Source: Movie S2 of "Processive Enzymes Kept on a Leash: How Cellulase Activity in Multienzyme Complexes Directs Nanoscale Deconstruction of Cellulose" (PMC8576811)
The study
The authors use real-time atomic force microscopy (AFM) to follow enzymes acting on single cellulose fibres. They compare the cellulosome, a large complex of enzymes on a scaffold protein, with enzymes that are not held in a complex (Trichoderma reesei cellulases, or a cellulosome taken apart).

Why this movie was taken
It is one of two movies of the intact cellulosome, purified from Clostridium thermocellum. There are no living cells. The substrate is a single fibre, a bundle of twisted cellulose fibrils from Acetobacter xylinum, released by ultrasonication and adsorbed on flat graphite in liquid. There is no fluorescent marker: this is one panel of AFM height, in false colour from black (low) through blue and orange to white (high); the bar is labelled 20 nm. The image is built by a tip scanning the surface. Scale bar 200 nm. The printed clock runs from 00:00:00 to 00:29:22, read as h:min:s (about 29 min). Whether time zero is enzyme addition is not stated.

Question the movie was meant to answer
How, if at all, do the shape, height and position of the fibre and its fibrils change over time with the cellulosome present?

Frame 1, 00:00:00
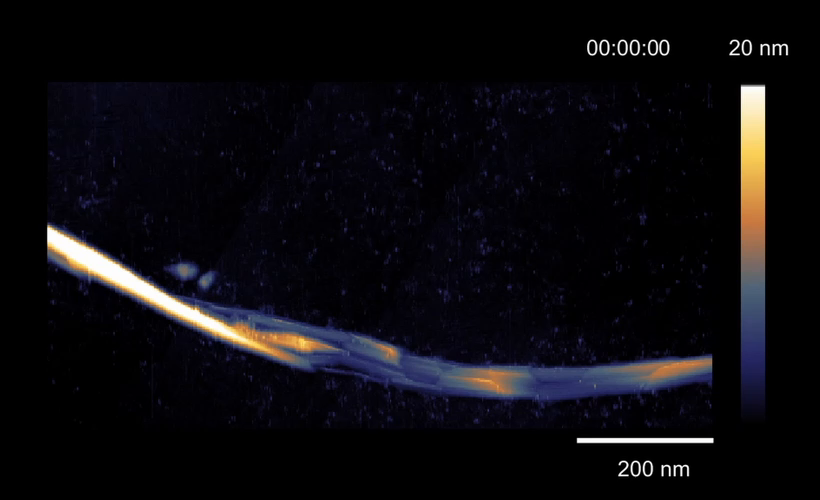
The system is a bundle of crystalline cellulose meeting the cellulosome that can digest it. Each fibril packs parallel glucan chains, held by hydrogen bonds and stacking so tightly that enzymes reach only surface chains, chain ends and disordered spots. From other work, the *C. thermocellum* scaffoldin CipA has nine docking sites for enzymes and a cellulose-binding module that anchors the complex to crystalline cellulose (PMC5069625). Endoglucanases cut within chains, while Cel48S runs along them from reducing ends releasing cellobiose (PMC5766998). Holding these activities together on a flexible scaffold may concentrate attack locally and let the complex work into gaps between fibrils. The experiment asks whether the fibre then thins, splits, shortens or shifts.

At this first time point the bundle is continuous across the field. One stretch is compact and reaches or exceeds the 20 nm height limit; beyond it the fibrils spread into a lower ribbon, mostly under about 10 nm, with higher patches where they probably twist or overlap. This loosening could come from sonication and adsorption, or from earlier digestion; one frame cannot say. Two bodies, about 30 and 20 nm across and 9–10 nm high, sit beside the compact stretch and could be cellulosomes or cellulose fragments. The low specks on the graphite may be adsorbed protein or scan noise.

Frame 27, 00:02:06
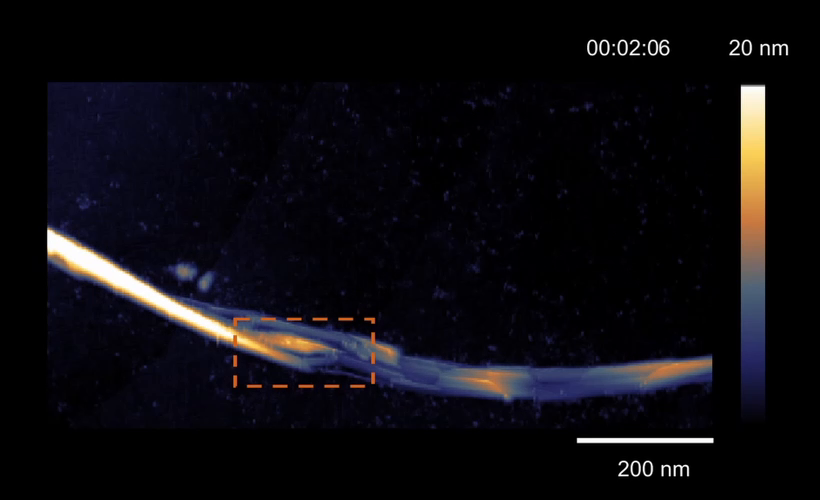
The bundle holds together over these two minutes, and its only likely change is local, where the compact stretch opens into the looser ribbon. There the raised fibrils become lower and less continuous: by 02:06 the ridge looks lower than at the start, a low gap shows more clearly beyond its tip, and small lumps appear just before the next raised patch. The authors box this same region.

Loosened fibrils expose more chain surface and probably more ends and defects, so a cellulosome could gain a foothold here and hydrolyse surface chains. The lumps could be bound complexes or frayed cellulose. With one scan about every 63 s, fibrils shifting or being nudged by the tip remain alternatives.

The compact stretch keeps its course, but its height saturates the scale, so modest thinning there would be hidden. The two bodies beside it stay put, suggesting they are stuck to the graphite; their identity remains open.

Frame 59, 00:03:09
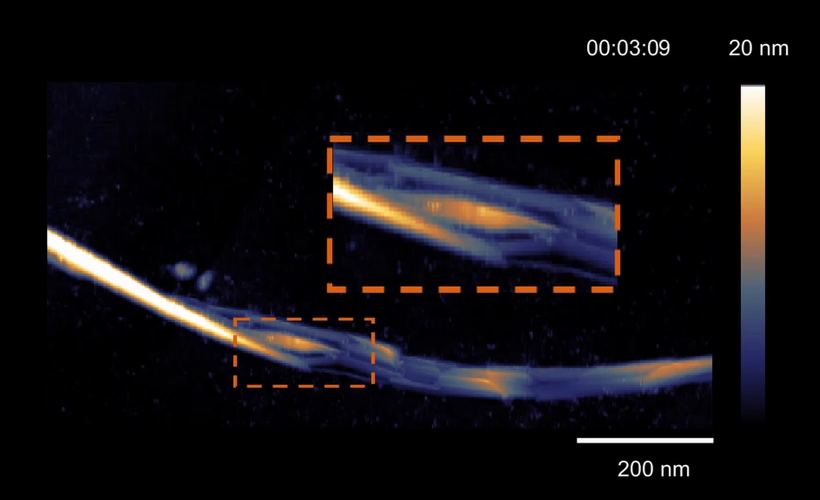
The bundle keeps its architecture over this scan: no fibril is visibly cut or shortened, so any hydrolysis is still below what these images resolve. The authors' enlargement now shows that the opening region holds two strands. The compact stretch tapers down along one edge, and a raised, lens-shaped fibril or overlap lies beside it, with low grooves between them and beyond their tips.

What changes is small surface relief. The lumps just before the next raised patch largely smooth out, a high spot on the raised fibril disappears, and a small streaky bump appears near that fibril's upstream end. Loss within about a minute fits weakly bound or moving protein better than firmly attached frayed cellulose, and streaks could come from something shifting under the tip, perhaps a cellulosome. Neither is proven.

The raised fibril looks slightly lower, but the graphite background is also darker, so a baseline shift could mimic thinning.

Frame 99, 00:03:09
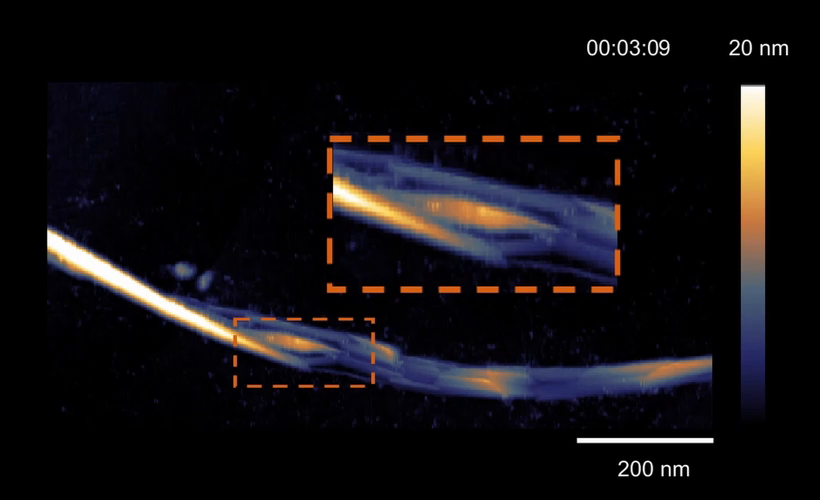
The cellulose and any bound cellulosome have had no time to change here: the clock still reads 00:03:09 and the fibre's relief is the same, so this is one scan held on display. The persistence of the small streaky bump on the raised fibril therefore says nothing about how long a complex might stay bound.

The held scan does show the starting architecture for any later attack. The tapering strand drops to a low, fairly blunt tip, while thin fibrils continue past it along the bundle's edge, and shallow grooves separate it from the raised fibril. If that tip is a true fibril end, it would probably offer chain ends to processive enzymes such as Cel48S, and the grooves could expose fibril sides to a flexible cellulosome. It could equally be a twist that takes the strand beneath its neighbours. Shortening of the tip or widening of the grooves in later scans would favour digestion.

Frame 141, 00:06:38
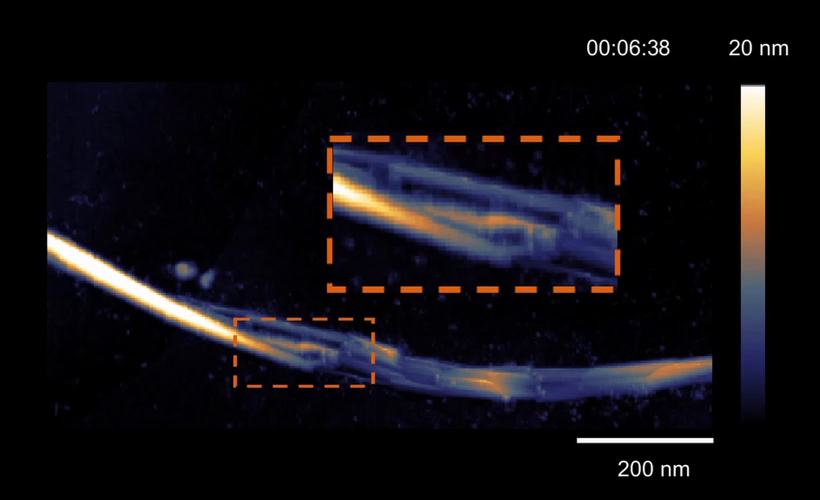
The cellulose is now probably being eroded locally, with the loss centred on the raised fibril in the boxed opening. By 05:35 its smooth, lens-shaped body has become a narrower, lumpy ridge lying closer to the tapering strand, and by 06:38 most of that ridge is lower and its downstream end is broken into low, blocky remnants. The groove along its outer side has widened and deepened. The compact stretch and the raised patches farther along look much the same, and the graphite is about as dark as at 03:09, so the baseline shift I raised earlier cannot easily explain this.

Attack confined to one exposed fibril fits a cellulosome working in place, with endoglucanases making new ends for Cel48S and its partners. The lumps could be bound complexes or partly digested cellulose. The fibril could also have slid or rolled toward its neighbour, perhaps pushed by the tip. The tapering strand's tip has not clearly receded, so end-on shortening there is not supported.

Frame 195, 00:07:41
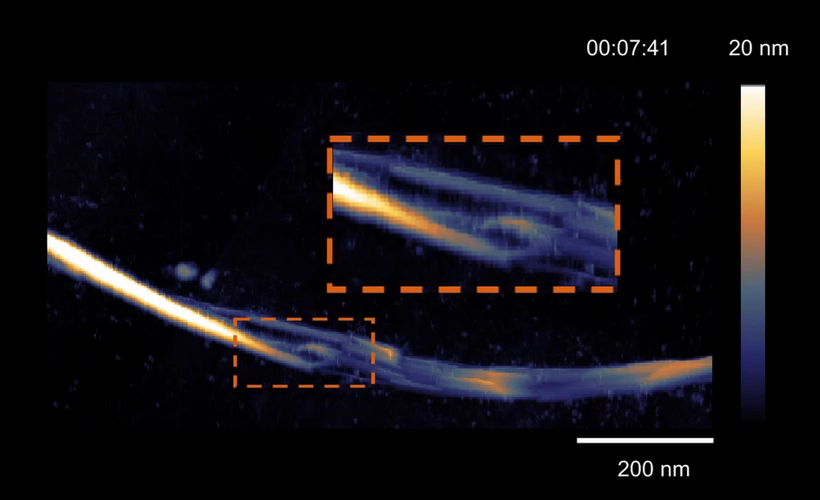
The raised fibril keeps losing height in place, now along the stretch that joined it to the tapering strand. At 06:38 a ridge still branched off that strand; by 07:41 roughly 60 nm of it has dropped by about 5 nm, leaving a short, curved remnant near the strand's tip. The blocky pieces downstream have also flattened. The tapering strand still reaches about the same place, so loss remains concentrated on the exposed fibril's top and sides, not at that tip.

The missing volume is about 4,000 nm³, an overestimate because the tip broadens fibrils, or roughly ten thousand cellobiose units. A processive fungal cellulase is estimated to release about four per second (PMC8390518), so full digestion within a minute would probably need dozens of enzymes, more than one cellulosome carries on CipA. Detachment or sinking of an already cut piece, or a push from the tip, is therefore at least as likely. The curved remnant could be leftover cellulose, a complex bound to it, or both.

New streaks over the loosened fibrils might reflect mobile ends or protein, but the graphite is streakier too, so scan noise may explain them.

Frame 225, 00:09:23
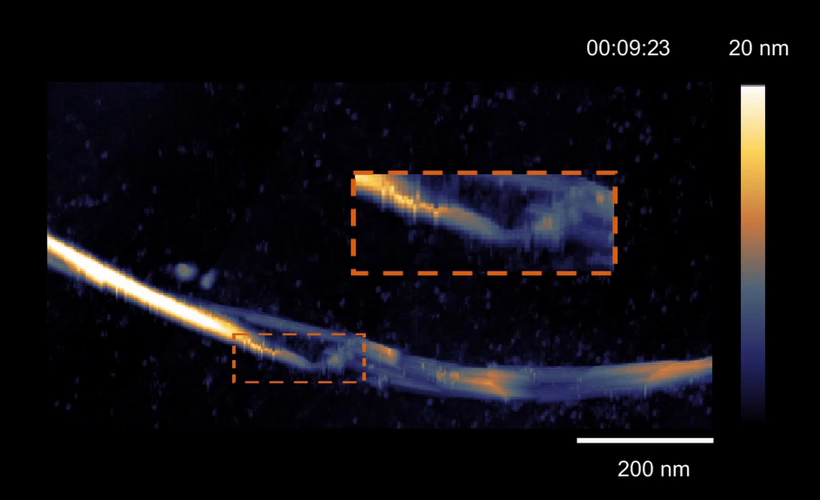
The damage now reaches the tapering strand, which earlier scans had left almost intact. By 09:23 much of it is narrower, from roughly 20–30 nm wide to 13–24 nm, and its crest is jagged over the first 60 nm, although the crest height is still much the same. Its tip has not receded, so this looks more like loss from its sides than shortening from the end. The jaggedness could come from enzyme complexes or loosened cellulose shifting under the tip as it scans.

Beyond the strand, the curved remnant has become an irregular clump, and the thin fibrils along the bundle's outer edge have largely vanished within the box. The bundle there is nearly reduced to this strand, the clump and the opposite-edge fibril, with an open gap between. Removing neighbours would expose fresh fibril sides, so a cellulosome could work its way inward.

A low ledge also appears along the far end of the compact stretch, suggesting a fibril has been peeled away or uncovered. Rolling or tip-driven displacement could explain part of this, but the raised patches downstream and the two nearby bodies stay in place.

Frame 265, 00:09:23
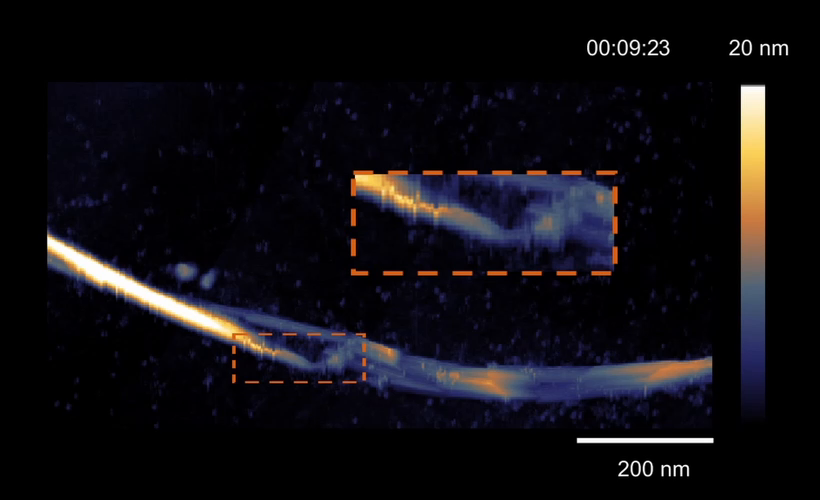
The cellulose has had no time to change: the clock still reads 00:09:23 and the relief is identical, so this is one scan held on display, probably as an "after" view to set against the 03:09 hold.

Between those two scans, the raised fibril that lay beside the tapering strand has lost most of its body, while the compact stretch and the downstream patches keep their course. That local contrast favours attack where fibrils were already loose and reachable, though a displaced fibril could also leave a gap.

The held scan tempers two earlier readings. The strand's jagged crest steps between neighbouring scan lines, and the compact stretch's steep edges are finely serrated too, so part of it may be poor tip tracking and not bound enzyme. The strand's low end also appears to run on as a thin link toward the clump, so it may not be a free end offering chain ends to Cel48S.

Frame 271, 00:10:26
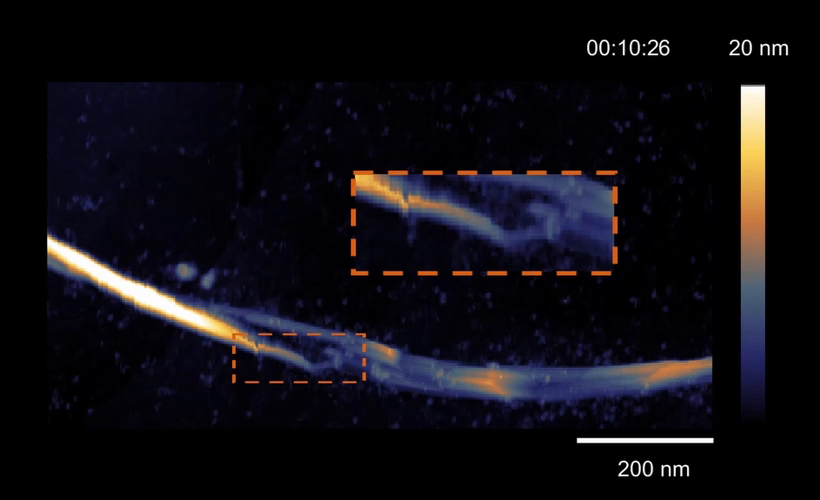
The clump beyond the tapering strand keeps eroding: its few-nanometre high spots are gone, leaving a low, hooked remnant still joined to the strand by the thin link. Cellulosomes could be trimming this partly dismantled cellulose, or a bound complex could have left and uncovered what lay beneath. A single scan cannot separate these, and loose pieces may also have shifted.

The tapering strand stays narrow but does not recede, so end-on shortening is still unsupported. Its crest is now mostly smooth, as are the compact stretch's serrated edges. The earlier jaggedness was therefore probably poor tip tracking or transient material, not lasting damage. One sharp notch crosses the strand about 40 nm into the box. It could be a first cut by endoglucanases, but it lines up with a thin streak along the scan direction, so it must persist to count.

The compact stretch and main downstream patches hold their course, so visible loss remains local.

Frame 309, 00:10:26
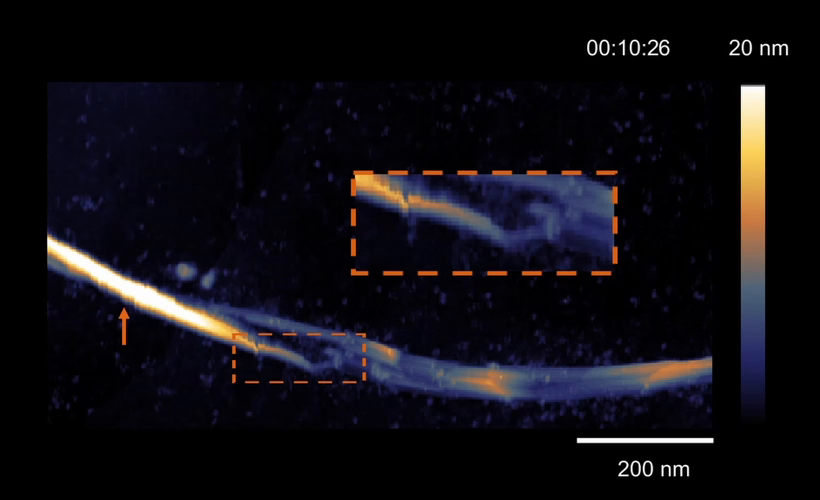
The cellulose and any bound cellulosome have had no time to change: the clock stays at 00:10:26 and the relief is identical, so this is one scan held on display. The notch across the tapering strand therefore has not yet passed the test of persisting into a second scan.

The authors' new arrow moves attention from the loosened fibrils to the compact stretch, upstream of the opening. There the bundle is still continuous, with no gap or clear dip at the arrow, although its crest saturates the height scale and could hide a loss of several nanometres. Tightly packed fibrils probably shield most of their chains, so a cellulosome would have to start from the outer surface, a twist or a disordered spot. A lasting dip, narrowing or split here in later scans would suggest that attack is not limited to fibrils that were already loose. A bend or sideways shift could instead reflect released tension or tip force.

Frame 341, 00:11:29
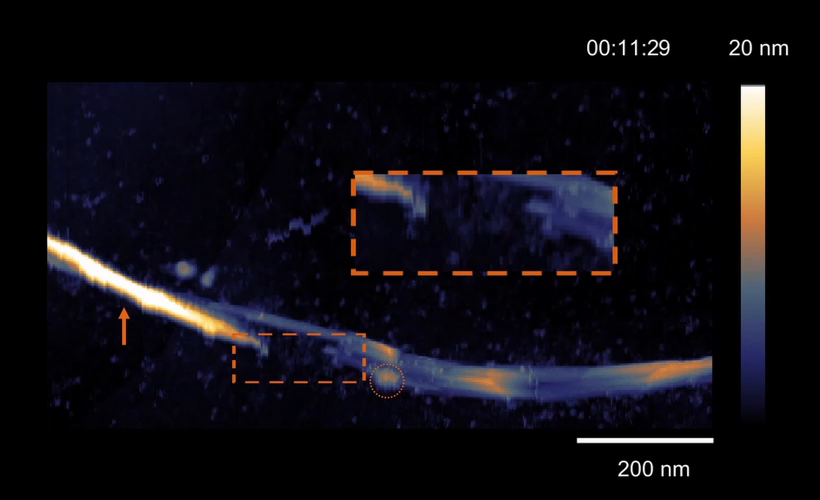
The loosened strand has come free of the downstream ribbon. By 11:29 it stops about 50 nm into the box, its end bent outward, and the roughly 60 nm beyond, with the link to the clump, is missing from its place. The break lies within about 10 nm of the earlier notch, so that notch was probably a real weak point, possibly an endoglucanase cut that the tip helped open.

The missing length need not have been digested. A low, jagged streak about 100 nm long appears on bare graphite in the same scan lines, so the tip was probably dragging loosened cellulose aside as it passed. Whether the strand was cut or only unhooked from the link cannot be told, but losing many chain layers in one scan fits displacement or release better than gradual trimming from an end.

A new rounded body, about 30–40 nm across and 10 nm high, sits at the ribbon's frayed edge, where the authors circle it. It could be a cellulosome docking on exposed fibrils, or a balled-up cellulose remnant. The compact stretch's edges are serrated again, but it remains continuous at the arrow.

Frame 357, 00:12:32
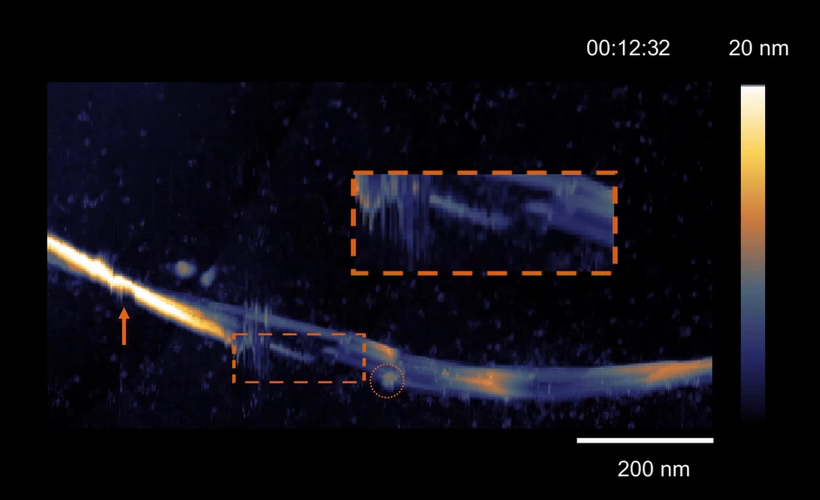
The strand is now a loose end, but much of its missing length is probably still here. Its last 40–50 nm has become streaks along the scan direction that reach across the neighbouring fibril, as expected if detached cellulose swings or is dragged under the tip. A slender fibril about 60–70 nm long lies in the gap, within about 10 nm of the strand's old course and two to three nanometres lower, while the jagged streak on the graphite has disappeared. This is most simply the same cellulose, swept aside in the previous scan and settled back, so little of it need have been hydrolysed. Whether it is still joined to the streaking end cannot be seen.

The compact stretch now has a narrow notch and small sideways step at the arrow. A cellulosome may have opened a weak point there, possibly through endoglucanase cuts at a twist or defect, but one scan cannot exclude a tracking slip or strain.

The circled body remains but is lower and smaller, which fits a rearranging complex or shrinking cellulose remnant.

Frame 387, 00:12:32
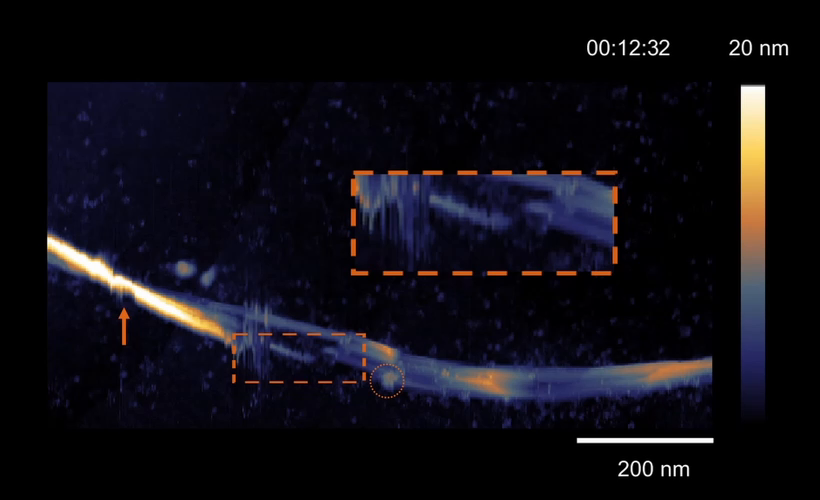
The cellulose and any bound cellulosome have had no time to change: the clock stays at 00:12:32 and the relief is identical, so this is one scan held on display. The notch in the compact stretch and the loose strand end are therefore still single observations.

The held scan does show that the bundle is not cut through at the arrow. Its crest narrows and steps sideways over roughly 30 nm but stays near the top of the height scale, with a slight bulge just upstream and low, streaky fringes along the lower edge. A few outer fibrils, perhaps nicked by endoglucanases, could be lifting or fraying there, or a bound complex could be moving under the tip. However, a faint streak crosses the graphite along the scan direction beside the notch, so a tracking slip could contribute. A notch that persists or deepens in later scans would favour real damage.

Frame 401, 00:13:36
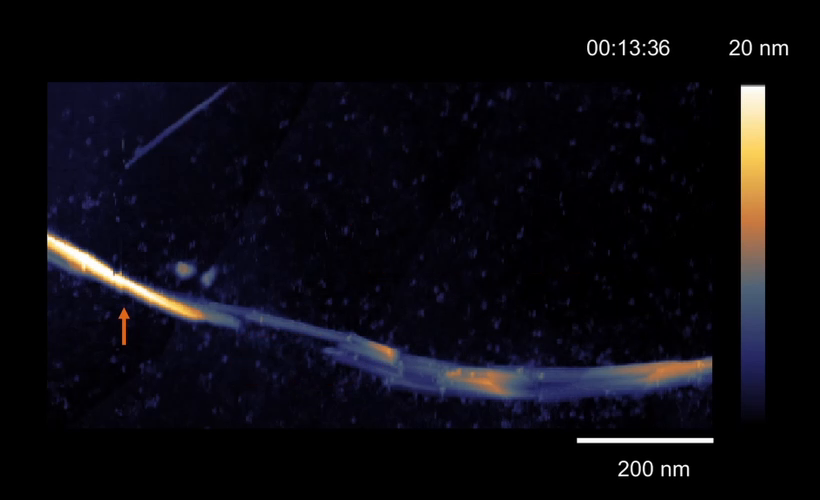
The tip has probably peeled a whole outer layer off the bundle in the middle of this scan. Upstream of the arrow the bundle begins as thick as at 12:32, but from the arrow to the old opening it has lost roughly a third of its cross-section, and its high part now stops about 40 nm short of where it did. The thrashing loose end and the slender fibril in the gap are gone. In the same scan, a straight fibril a few nanometres high appears on the bare graphite, with at least 190 nm in view before it leaves the scan area. Its near end lies on the same scan line as the notch at the arrow, so the layer was probably still in place when the tip passed the upstream part and swung aside as it reached that line. It may still be attached upstream; a piece drifting in from elsewhere is less likely.

The notch at the arrow has nearly smoothed out, so it was probably not a cut through the core. Cellulosomal endoglucanases could have loosened this layer and its downstream end, letting the tip pull it away. The loss is then mostly release, not digestion to sugar.

The circled body has also disappeared, consistent with a departing complex or a loose fragment.

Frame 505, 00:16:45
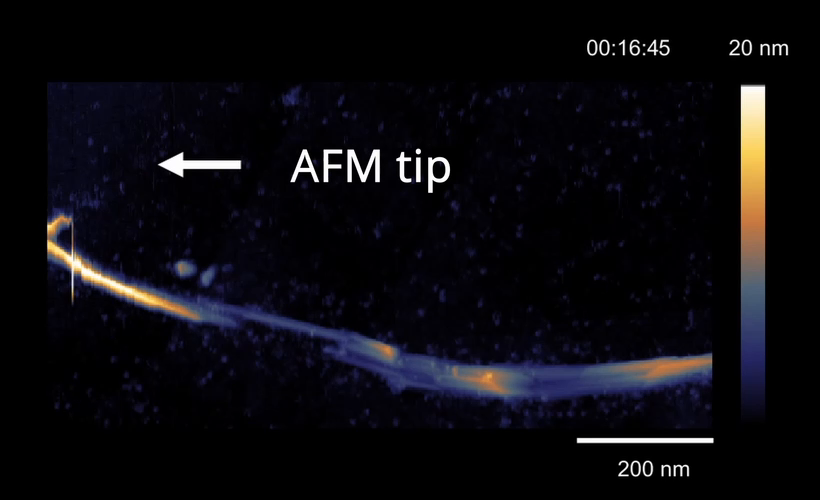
The bundle is splayed into two arms, and the outer one then loses its long free part. At 14:39 the fibril on the graphite runs about 340 nm back to meet the compact stretch at the edge of the view, thickening from 4–5 nm high to about 15 nm at its base, so it was peeled sideways and not cut out as a separate piece. The authors' "AFM tip" label suggests the same.

The arm stays nearly in place through 15:42, becoming lumpier where it tapers, which the authors mark. By 16:45 only a hooked stub about 35 nm long remains. Cellulosomal endoglucanases could have weakened that taper before the tip broke it. However, a tall streak runs along the scan direction from the stub's end across the bundle, so displacement mid-scan could explain the loss without a cut.

The remaining compact stretch also thins toward its tapering end: by 16:45 its crest there is 3–4 nm lower than at 13:36, while the downstream ribbon and the two nearby bodies keep their height. Erosion from the newly exposed side or fibril rearrangement would both fit.

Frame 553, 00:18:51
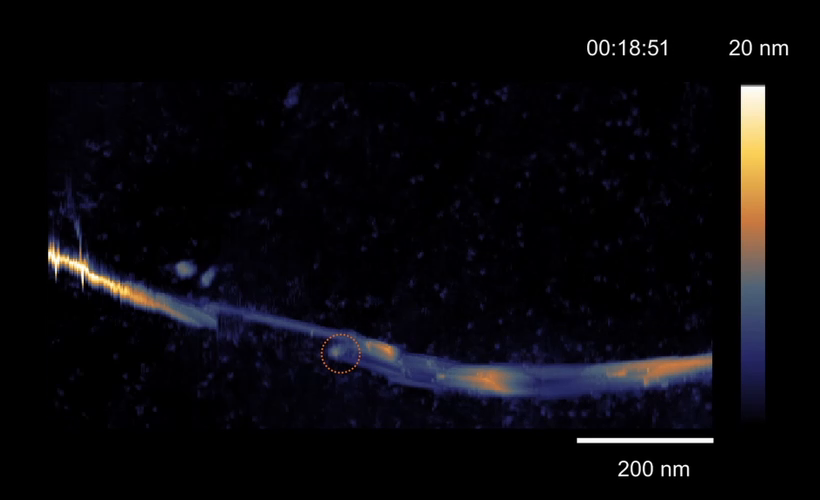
A new body has attached, or formed, at the frayed upstream end of the downstream ribbon, where the cut fibrils should offer chain ends and exposed sides. At 17:48 it is an irregular lump merging with the frayed tips. By 18:51 it is a more compact body, roughly 25 nm across and under 10 nm high, and the cellulose between it and the raised patch looks lower. The authors circle it, so I suspect a cellulosome docked through CipA's binding module and eroding the fibrils beside it. A curled-up cellulose end would look similar.

The compact stretch changes more. Between 17:48 and 18:51 the crest along roughly 100 nm of its middle drops by 3–4 nm, while the ribbon and the two nearby bodies keep their height, so a baseline shift cannot explain it. Surface fibrils may have been removed or loosened. Its lower end now stops abruptly at one scan line, with streaks beyond, and its edges are serrated, so poor tracking over moving fibrils may contribute.

The hooked stub is gone by 17:48, and faint streaks on the graphite there at 18:51 could be a loose remnant swept by the tip. The slender fibril bridging to the ribbon remains uncut.

